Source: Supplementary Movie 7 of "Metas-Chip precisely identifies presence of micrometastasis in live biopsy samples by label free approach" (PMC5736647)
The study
The authors build a chip whose microelectrodes are each covered by a single human umbilical vein endothelial cell (HUVEC). Unprocessed biopsy samples from breast cancer patients are placed on it, and the HUVECs are followed by microscopy and electrical recording to test whether the chip can report metastatic cells.

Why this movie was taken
It belongs to a set comparing how HUVECs fare with different samples: non-malignant lymph node, healthy blood white cells, and, here, a malignant lymph node sample taken by fine needle aspiration (FNA; red blood cells removed). The file order and the printed label 'FNA of malignant cancer patient' match this; one figure legend numbers the movies differently. It is a single-panel, colour optical time-lapse; no fluorescent marker is described, and the purple tone is not said to report anything. The frames do not say at the start which cells are HUVECs and which come from the patient. A sliding time bar ends at 5:00, unit not printed (probably hours, as recordings lasted 4-5 h). No scale bar is visible in the first or last frame. Text and arrows are added by the authors.

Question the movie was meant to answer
What, if anything, happens to the shape and position of HUVECs when cells from a malignant lymph node sample are present?

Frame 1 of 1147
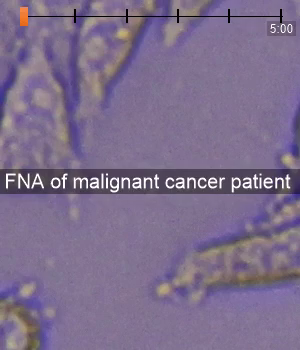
HUVECs are endothelial cells, which in a vessel form a flat lining held together by VE-cadherin junctions and anchored to matrix through integrins, with actomyosin tension balanced against those attachments. Metastatic cells crossing a vessel wall must overcome this barrier; in other studies they do so by loosening junctions, through secreted factors or direct contact, and endothelial cells respond by contracting, retracting or moving aside. Here the malignant lymph node aspirate, probably a mixture of tumour cells, lymphocytes and stromal cells, tests whether HUVECs on a chip do the same.

At the start the adherent cells are sparse, not a sealed sheet. Several long, tapered cells lie side by side on one side of a broad cell-free area, and another extends into it from the opposite side. The spread cells are attached and look intact: their cytoplasm is granular, and two show an oval nucleus with what are probably nucleoli. Their narrow ends, one trailing a thin beaded process, suggest motile or partly retracted cells, but one frame cannot separate these. A more compact, thick-edged cell at the lower margin could be a patient cell or a rounded HUVEC. The small refractile bodies at cell tips may be blebs, vesicles or debris. Without a marker, identity must come from behaviour: who advances, and who yields.

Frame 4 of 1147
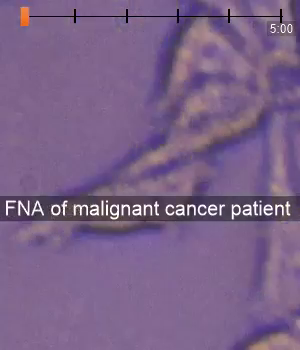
No cell response can be read from this interval. The time bar has barely advanced, by about a minute if it runs in hours, yet every cell and gap is in a different arrangement. Endothelial cells typically crawl only tens of micrometres per hour, and attached cells could not all rearrange this quickly, so the view has almost certainly switched to another field. The layout in the first note therefore cannot serve as the baseline for what follows.

In this field, a broad, spread cell with granular cytoplasm narrows into a long process reaching into open substrate, and a second elongated cell appears to lie along it, ending in a ragged tip. Slender cells stand close behind them. These shapes suggest attached, polarised cells with adhesions holding them stretched against actomyosin tension. The open substrate again shows there is no sealed monolayer. Whether the paired cells are two HUVECs or a HUVEC and a patient cell remains unknown.

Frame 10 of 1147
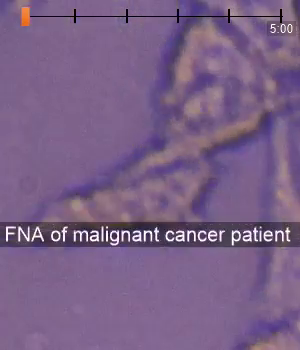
Both paired cells remain attached and stretched, with no measurable retraction or advance over what would be only a minute or two. The same cells and the open substrate around them persist, so this field can serve as a provisional baseline.

The broad cell keeps its long process, while its granules and the outline of its flank differ slightly. That probably reflects ordinary organelle movement and small membrane fluctuations, although a slight focus change could do the same. These differences appear early and then hold, so they do not show a sustained contraction.

The lower cell, now less covered by the caption, has a broad, granular body and a blunt end lying against its neighbour's process. It is therefore a substantial spread cell rather than the slender partner described earlier. The caption now covers where its ragged tip lay, so loss of that tip cannot be read as retraction. Close contact alone does not show a junction or reveal which cell is the HUVEC.

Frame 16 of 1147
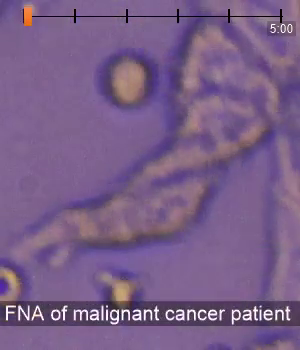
Loose cells or fragments are reaching the field, probably patient material settling from the aspirate. A ring-shaped body lands near the lower cell's tip and stays close by. A small irregular body follows, then a round cell appears beside the broad cell. Their abrupt arrival and compact outlines suggest suspended cells that have not spread. Without a marker, they could be tumour cells, leukocytes, residual red cells or dying cells. The irregular body shifts slightly and shows a side projection, which could be a protrusion or just rotation.

Both spread cells were attached before this material appeared, so the pair is more probably two HUVECs than the mixed pair I left open earlier. Neither shows a clear retraction. The lower cell's tapered tip is now uncovered and still extended, with a short knobbed side branch that appeared during this interval, perhaps a small protrusion or adhering material. The broad cell's flank looks smoother, too slight a change to call contraction. Any response to contact would have to develop from here.

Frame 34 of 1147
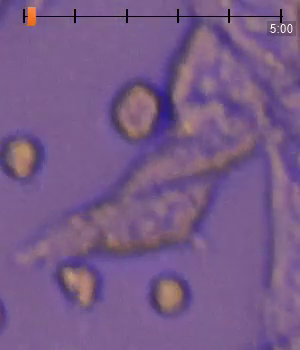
Patient material keeps reaching the HUVECs, and some of it now lies very close to them. The largest round cell drifts over roughly five minutes (if the bar is in hours) along the broad cell's flank toward its narrowing neck. As it goes it becomes broader, less refractile and more mottled, perhaps early adhesion and flattening, although a focus change could look similar. Beneath the lower cell, the irregular body first looks compact, then elongates and becomes notched. That could be amoeboid shape change, as leukocytes or some tumour cells show, or a loose body rotating. Two more compact cells arrive, while the ring-shaped body leaves view, so it was not firmly anchored.

Both presumed HUVECs stay spread, and the lower cell's tip remains extended. Its knobbed side branch dwindles and disappears, while its blunt end sharpens and shows a tiny projection. These small, local edge changes resemble ordinary remodelling, without coordinated retraction. The overlapping halos at the broad cell's flank show proximity, but cannot prove adhesion or signalling.

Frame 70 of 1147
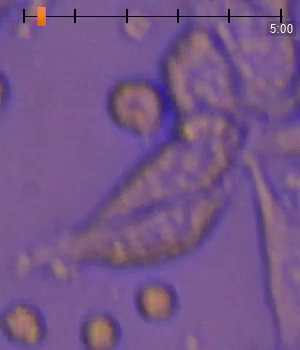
The HUVECs are now changing shape together, the first departure from the local edge flicker seen so far. Over roughly ten minutes (if the bar is in hours), the lower cell's angular blunt end rounds off, and its broad tip thins into a beaded strand, mostly late in the interval. Beside the pair, neighbouring cells draw apart around a small new cell-free gap. This fits actomyosin tension beginning to outweigh some adhesions, although ordinary migration could look the same.

A granular fold sharpens into a border across the broad cell's neck, so what I called one cell with a long process may be two, or one cell being constricted.

The large round cell stays against this flank and ends with a small bulge toward the neck, but proximity does not show that it causes the change. The irregular body repeatedly forms and loses a tail, favouring amoeboid motility, probably a leukocyte. Its final displacement could be partly drift, because a nearby round cell shifts away too.

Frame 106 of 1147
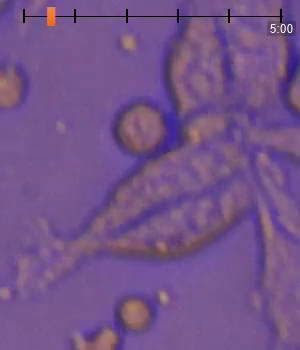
The presumed HUVECs are extending and remodelling, which argues against the sustained retraction I suggested last time. Over about eleven minutes (if the bar is in hours), the beaded tip spreads into a thin ruffled fan, narrows midway, then broadens again and branches. That probably reflects cycles of actin-driven protrusion and partial withdrawal. Both paired cells taper into this neck, so either may own the fan. The lower cell's opposite end meanwhile advances toward its neighbours and narrows the gap I described there. The tip stays out while the body shifts toward the cluster, so the cell is probably still anchored at its far end.

The border across the broad cell's neck persists and the part above it has its own oval, nucleus-like outline, so these are more probably two touching cells than one being constricted.

The large round cell briefly puts out a blunt bulge toward this border, then rounds up and settles in the angle between the cells without spreading. Another loose cell passes through notched and lobed shapes, as a motile leukocyte might.

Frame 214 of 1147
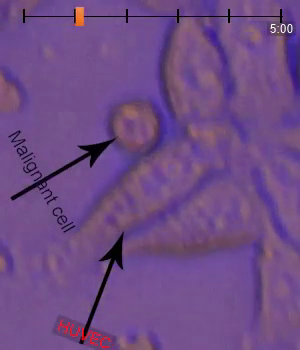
The HUVECs are spreading and shifting their shape over about half an hour (if the bar is in hours), still without sustained retraction. The lower cell's narrow end withdraws from the shared neck, while its opposite end widens into a corner against the neighbouring cells and its free edge straightens. It becomes more triangular, as if adhesions there now carry the load while those at the tip release. The upper cell keeps the far extension and its neck broadens, so the fan I could not assign probably belongs to it. That fan flattens, ruffles, branches and thins again, consistent with continued actin-driven protrusion.

The authors now label the large round cell malignant and mark the HUVEC at the seam between the pair, though no marker confirms either identity. The labelled malignant cell briefly becomes oval, then rounds up beside the flank without spreading, so my earlier suggestion of flattening is not supported. The flank shows no local pulling away, so proximity alone has not yet caused visible displacement.

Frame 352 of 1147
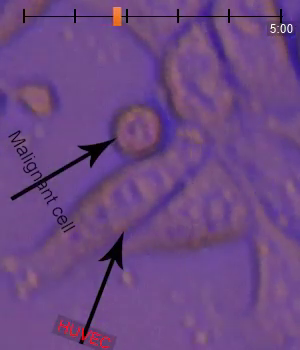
The upper HUVEC is redistributing along its long axis, away from the cell cluster, over about three-quarters of an hour (if the bar is in hours). Its oval, probably nuclear region shifts toward the far extension and comes to show a banded interior, perhaps nucleoli and nuclear folds. The extension becomes broader and better defined, still ending in a ruffled tip, while the end beside the cluster narrows. Continued protrusion ahead with adhesion release behind would explain this, so it looks more like polarised migration than collapse, although early withdrawal from the labelled malignant cell remains possible. The lower cell keeps its triangular form but gives up some of its corner against the neighbours.

The malignant cell is not inert. Early on, for a few minutes, it becomes heart-shaped, with one blunt point toward the HUVEC's flank and another toward the cluster, then rounds up again without spreading. Short-lived protrusion or cortical contraction could do this, and the HUVEC shows no immediate response. Nearness still cannot establish cause, particularly as another adherent cell extends into the open substrate behind the malignant cell rather than retreating. A small cell farther off appears lobed, elongated and then wedge-shaped, as a motile leukocyte might.

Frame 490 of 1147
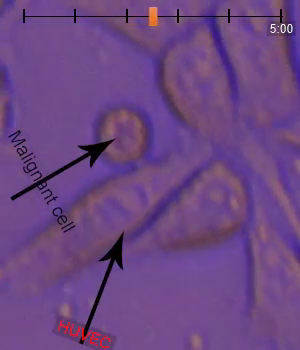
The paired HUVECs are coming apart along their shared side over about three-quarters of an hour (if the bar is in hours), while both remain spread. The seam between them becomes a wider, more continuous cleft, and the lower cell rounds its upper corner as its edge pulls back. Contact is probably loosening as actomyosin tension shifts the load to other adhesions, though no junction marker shows this directly.

The upper HUVEC thins at its cluster end. Small refractile bodies there round up and then disappear by mid-interval, perhaps blebs or vesicles of a retracting rear, or loose material detaching. Its nuclear region shifts further toward the far end before settling, and that end stays broad and extends to the limit of view, supporting polarised migration over collapse.

The malignant cell ends slightly farther from the cluster, without advancing into the space beside the thinning HUVEC. From mid-interval it repeatedly carries a tiny projection that reaches into the gap toward the flank, present on and off for about a quarter of an hour. This could be a thin probing process or a tether holding it loosely to the HUVEC; a trapped particle is also possible. The cleft lies on the HUVEC's far side, so direct pushing is an unlikely cause; a contact signal, a soluble one or ordinary motility all remain possible.

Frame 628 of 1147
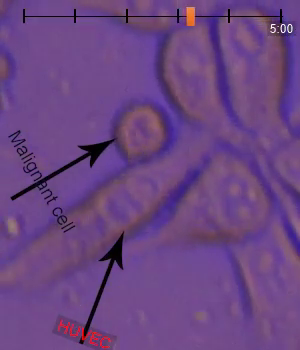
The HUVECs are separating at several contacts while staying spread, so loosening is not confined to the contact nearest the malignant cell. Over about 45 minutes (if the bar is in hours), the lower cell carries its nucleated body deeper into the cluster, overlapping or displacing a neighbour, and leaves a tapered tail beside the upper HUVEC. The cleft between them widens into a wedge. This looks like migration with the rear still anchored, more than contraction. In the cluster, a second cleft lengthens between two neighbours, and one becomes narrower and more teardrop-shaped.

The upper HUVEC's nuclear region edges slightly back toward the cluster and its cluster end stays attached, without further thinning, so the departure from the cluster I inferred has stalled.

The malignant cell keeps its tiny projection toward this HUVEC for roughly the first ten minutes, then loses it, settles against the flank and creeps gradually toward the angle between HUVEC and cluster, briefly oval on the way. It could be crawling or drifting, but neither neighbour visibly yields there. A diffusible signal could reach all these contacts, but so could ordinary motility in a sparse culture: in the study's non-malignant lymph node recording, a cleft also widens between two paired HUVECs that both stay spread.

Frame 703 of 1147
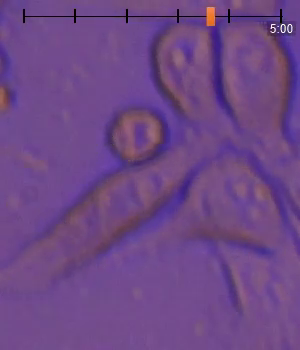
The lower HUVEC now re-spreads rather than contracting further. Over about 25 minutes (if the bar is in hours), its rounded, nucleated body flattens and its free margin draws out into a sharp corner against or over the neighbour behind it, mostly in the second half. Its tail beside the upper HUVEC becomes faint and blunter. Protrusion and new adhesion on the cluster side, with release behind, would explain both, supporting the migration I proposed.

The upper HUVEC stays elongated and attached. Midway its neck, next to the malignant cell, carries a small rounded bulge that subsides within minutes, leaving a smoother outline. Its probable nuclear region shifts slightly back toward the cluster, so travel toward its far end has not resumed. The cleft between the pair persists without clear widening. In the cluster, the two neighbours stay separated by their own cleft while tapering toward a shared contact point, and the nearer becomes more teardrop-shaped.

The malignant cell slides away from the cluster along the HUVEC's flank by more than its own radius, makes one short partial return, and then comes back over the last four minutes or so, still nearly round. This back-and-forth suggests weak attachment, and the flank shows no lasting indentation beneath it.

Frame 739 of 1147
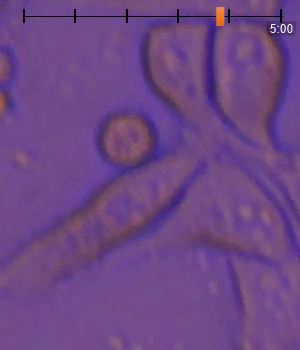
The cluster cells keep remodelling into a more stretched arrangement around one shared contact zone, without wholesale retraction. Over about ten minutes (if the bar is in hours), the cleft between the two cluster neighbours extends along their tapering ends. The farther cell pinches into a distinct waist and becomes as teardrop-shaped as its partner. Lateral contact is probably being lost while adhesion at the narrow ends holds, leaving actomyosin tension to shape the cells.

The lower HUVEC continues to flatten: its rounded apex blends into the contact zone and its far corner reaches slightly further. The cleft beside the upper HUVEC becomes more continuous toward that zone, but this HUVEC stays elongated and attached.

The malignant cell slides away, returns, and moves away again, ending slightly farther from the cluster, still round. Its interior pattern changes, consistent with rolling or internal movement under weak attachment. The nearer cluster cell's free edge advances slightly into the open space on that cell's side, which argues against a general retreat from it.

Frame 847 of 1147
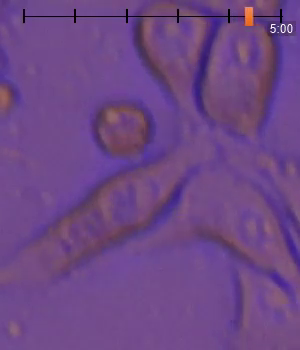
The cluster cells are now losing part of the shared contact that I thought was holding. Over about half an hour (if the bar is in hours), the farther cluster cell's waist smooths out and its tapered end shortens, mostly late, into a blunter base with the cleft curving beneath it. Its partner narrows to a slender neck as the farther cell bulges toward it. Adhesions at that narrow end are probably releasing, letting cortical tension round it, though the body stays spread.

The lower HUVEC draws out along its free margin, and late on a new cleft separates its far corner from the neighbour behind. This fits stretching as the contact loosens. The upper HUVEC stays attached and its extension slims slightly. Its oval, probably nuclear region keeps the banded interior it has shown for hours, so nothing inside it announces new damage.

The malignant cell edges off the flank, at times slightly oval, and ends with a bright inclusion and a small knob pointing back toward the HUVEC. Contacts therefore change beyond its reach, leaving a soluble signal or ordinary motility equally open.

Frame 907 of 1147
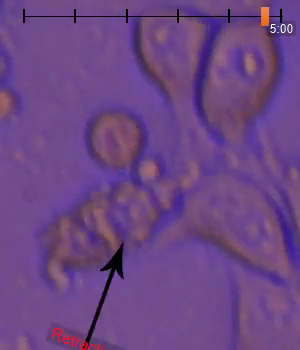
The upper HUVEC abruptly collapses. It stays elongated for almost the whole interval, its nuclear region unchanged apart from small shifts. Then, between two recorded images about a minute apart (if the bar is in hours), it loses its long far extension, shortens from both ends and becomes a knobbly, blebbed mass. The authors' label begins "Retract", but blebbing suggests more than orderly withdrawal: cortical actomyosin is probably contracting hard as adhesions fail and membrane bulges from the cortex. In other cells, caspase-cleaved ROCK1 drives such contraction and blebbing during apoptosis (PMC8087448); death is plausible here, but not shown. My earlier preference for migration over collapse does not fit this outcome.

The malignant cell, early on still dotted with a tiny projection into the gap, rests against the flank for about eight minutes, briefly draws out a point toward the HUVEC's neck, and has lifted slightly away in the last image before the collapse. Contact could have triggered the failure, but similar approaches earlier did not. A small round body beside the malignant cell is probably a bleb or fragment. The lower HUVEC and the cluster cells stay spread, and the nearer cluster cell keeps its slender neck, so the failure is confined to one HUVEC. That fits a local trigger or one cell's own vulnerability better than a uniform soluble effect.

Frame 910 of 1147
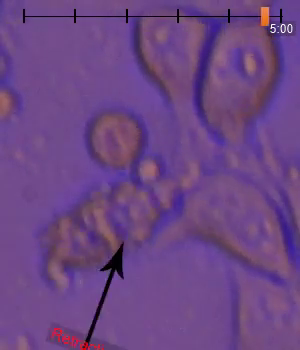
The system shows no change here because no new moment has been recorded: the collapsed HUVEC, the malignant cell and the spread neighbours keep the same outlines and internal texture, and the time bar does not advance. Images were recorded about a minute apart (if the bar is in hours), and each stays on view for about three frames throughout the movie. In other cells, individual blebs typically grow and retract within about a minute or two, so the recording can miss much of a bleb's life, and this stillness should not be read as the end of blebbing or as death. Whether this HUVEC can re-spread, keeps blebbing or breaks up must be judged at the next image.

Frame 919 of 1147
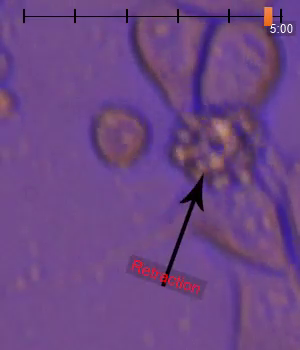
The upper HUVEC gives up its remaining spread footprint and contracts into a blebbing ball. Over about four minutes (if the bar is in hours), its elongated mass first shortens abruptly toward the cluster. It then shifts onto the contact zone between the cluster cells and the lower HUVEC, and becomes rounder. The blebs keep rearranging, so cortical contraction is still active. Its far adhesions have probably failed while the cluster end held, letting actomyosin haul the body there; passive recoil or drift could contribute. Small specks and a faint strand where it lay may be retraction remnants; apoptotic HUVECs in other work leave membrane footprints as they retract (PMC12528690). Shrinkage with persistent blebbing makes apoptosis more plausible, but no death marker confirms it.

The malignant cell jumps toward the cluster by most of its own radius at the moment the HUVEC recoils, with blebs pressed against it, then settles back near its old place and ends separate from the ball. The collapsing HUVEC probably shoved or dragged it, so it is moved by the collapse and does not visibly drive it. The neighbours remain spread beneath or beside the ball, keeping the failure confined to one cell, although the ball now hides their narrow ends.

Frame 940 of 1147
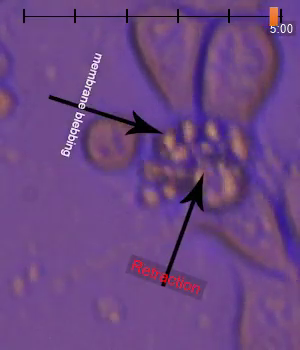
The collapsed HUVEC is now blebbing hard and appears to be dividing into lobes, which the authors label membrane blebbing. Over about six minutes (if the bar is in hours), its coarse blebs rearrange from moment to moment. A large rounded lobe then forms over the lower HUVEC and gains a ring-like outline, while the rest resolves into discrete small bodies, several spreading outward late on. Cortical actomyosin is probably still squeezing cytoplasm through weak points in the cortex. In apoptotic cells, this stage often precedes breakup into membrane-bound bodies, so apoptosis is now the better reading, though blebs still joined to the cell cannot be told from free fragments. The cell mass no longer compacts as it did before, but its outward spread is not re-adhesion.

The malignant cell drifts slightly, still round and unblebbed, and the outermost bodies spread close to it. The lower HUVEC and cluster cells stay broad and smooth-edged, so the blebbing has not spread to them.

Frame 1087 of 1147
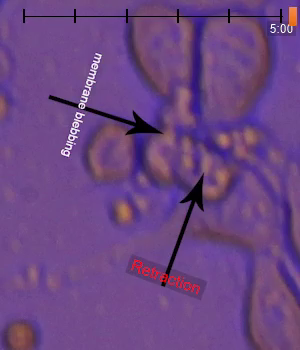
The collapsed HUVEC rearranges from a scatter of coarse blebs into a smoother lobed mass with small bodies around it, with no sign of re-spreading. Over about 20 minutes (if the bar is in hours), a bean-shaped body emerges first, broadens toward the malignant cell, then divides into unequal lobes. A group of small bodies moves onto open substrate, so some are probably detached fragments, as in apoptotic breakup. Blebs being drawn back into the body could explain the smoothing. The time bar then stops and every cell holds still, so that stillness is a held frame and not evidence of death.

The malignant cell, unblebbed, flattens its side facing the mass, leaving a narrow gap; contact remains unproven.

The lower HUVEC stays spread but shortens its far corner, and the neighbour behind narrows, so ordinary remodelling or mild retraction continues there without blebbing. Severe failure remains confined to one cell, and its cause unresolved.

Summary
HUVECs balance actomyosin tension against adhesions to the substrate and to each other; tumour cells that cross endothelium must disturb that balance. Here the HUVECs form a sparse group rather than a sealed lining. Times assume the bar is in hours; images are about a minute apart. After an early switch of field, patient cells arrive within minutes, and by about 0:10 a large round cell, later labelled malignant, lies beside the upper HUVEC of a pair. For over four hours the HUVECs remodel without collapsing: the tip ruffles, the pair separates along a cleft (clear by 2:30), and neighbours become teardrop-shaped from about 3:10. The malignant cell drifts back and forth without spreading, but it briefly becomes pointed and for spells carries a tiny projection toward the HUVEC. At about 4:40, between one image and the next, the upper HUVEC loses its long extension and blebs; within four more minutes it contracts onto the neighbouring contact zone, jolting the malignant cell. By the end, slightly past the 5:00 mark, it is a lobed mass with probable fragments around it. Cortical contraction with adhesion failure explains this, and apoptosis is likely but unproven. Its neighbours stay spread.

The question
The movie answers the question partly. It clearly shows that one HUVEC beside the labelled malignant cell retracts, shifts toward the cluster and blebs: it is long and attached at frame 905, collapsed at 907, rounded by 919 and lobed at 1087. Neighbouring contacts loosen earlier, but those cells remain spread. The movie does not show that the malignant cell caused the collapse. That cell approached the flank repeatedly without effect, rested against it for about eight minutes, and had lifted slightly away in the last image before the collapse. Identities rest on the authors' labels and only one HUVEC fails here. The companion movies help: with a non-malignant lymph node sample, two HUVECs stay spread for about seven hours although a cleft widens between them, and with healthy white cells the elongated HUVECs persist for a similar time, so cleft opening alone is not specific. In a second malignant aspirate recording, a HUVEC beside a labelled metastatic cell also blebs abruptly after hours. That favours an effect of the malignant sample, but so few cells cannot exclude spontaneous death.

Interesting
First, the HUVEC collapses within about a minute after hours of nearby contact, with no clear internal warning: the banded nuclear region seen before the collapse had looked much the same since about frame 280. This suggests a threshold rather than a gradual decline. I am confident of the timing, but not of the meaning. Caspase and calcium reporters, with ROCK or caspase inhibitors, would test it; a lytic death should be tested too, since liver tumour cells have been reported to cause HUVEC necroptosis without contact (PMC7889896).

Second, the collapse is confined to one cell while its neighbours stay smooth-edged (frames 907 to 1087). This suggests a local trigger or individual vulnerability rather than uniform soluble toxicity. Confidence is moderate, from a single event. Conditioned medium, compared with single tumour cells placed on many HUVECs, would separate these.

Third, the labelled malignant cell never spreads, yet a tiny projection recurs in the gap to the HUVEC (about frames 435 to 517, and again from about 847), and it later flattens its side facing the blebbing mass (frame 1087). It could be probing or tethering the HUVEC, or be pressed by the mass. Confidence is low, because contact is unproven. Epithelial and leukocyte markers, with membrane-labelled HUVECs imaged in three dimensions, would establish its identity and any contact or uptake.

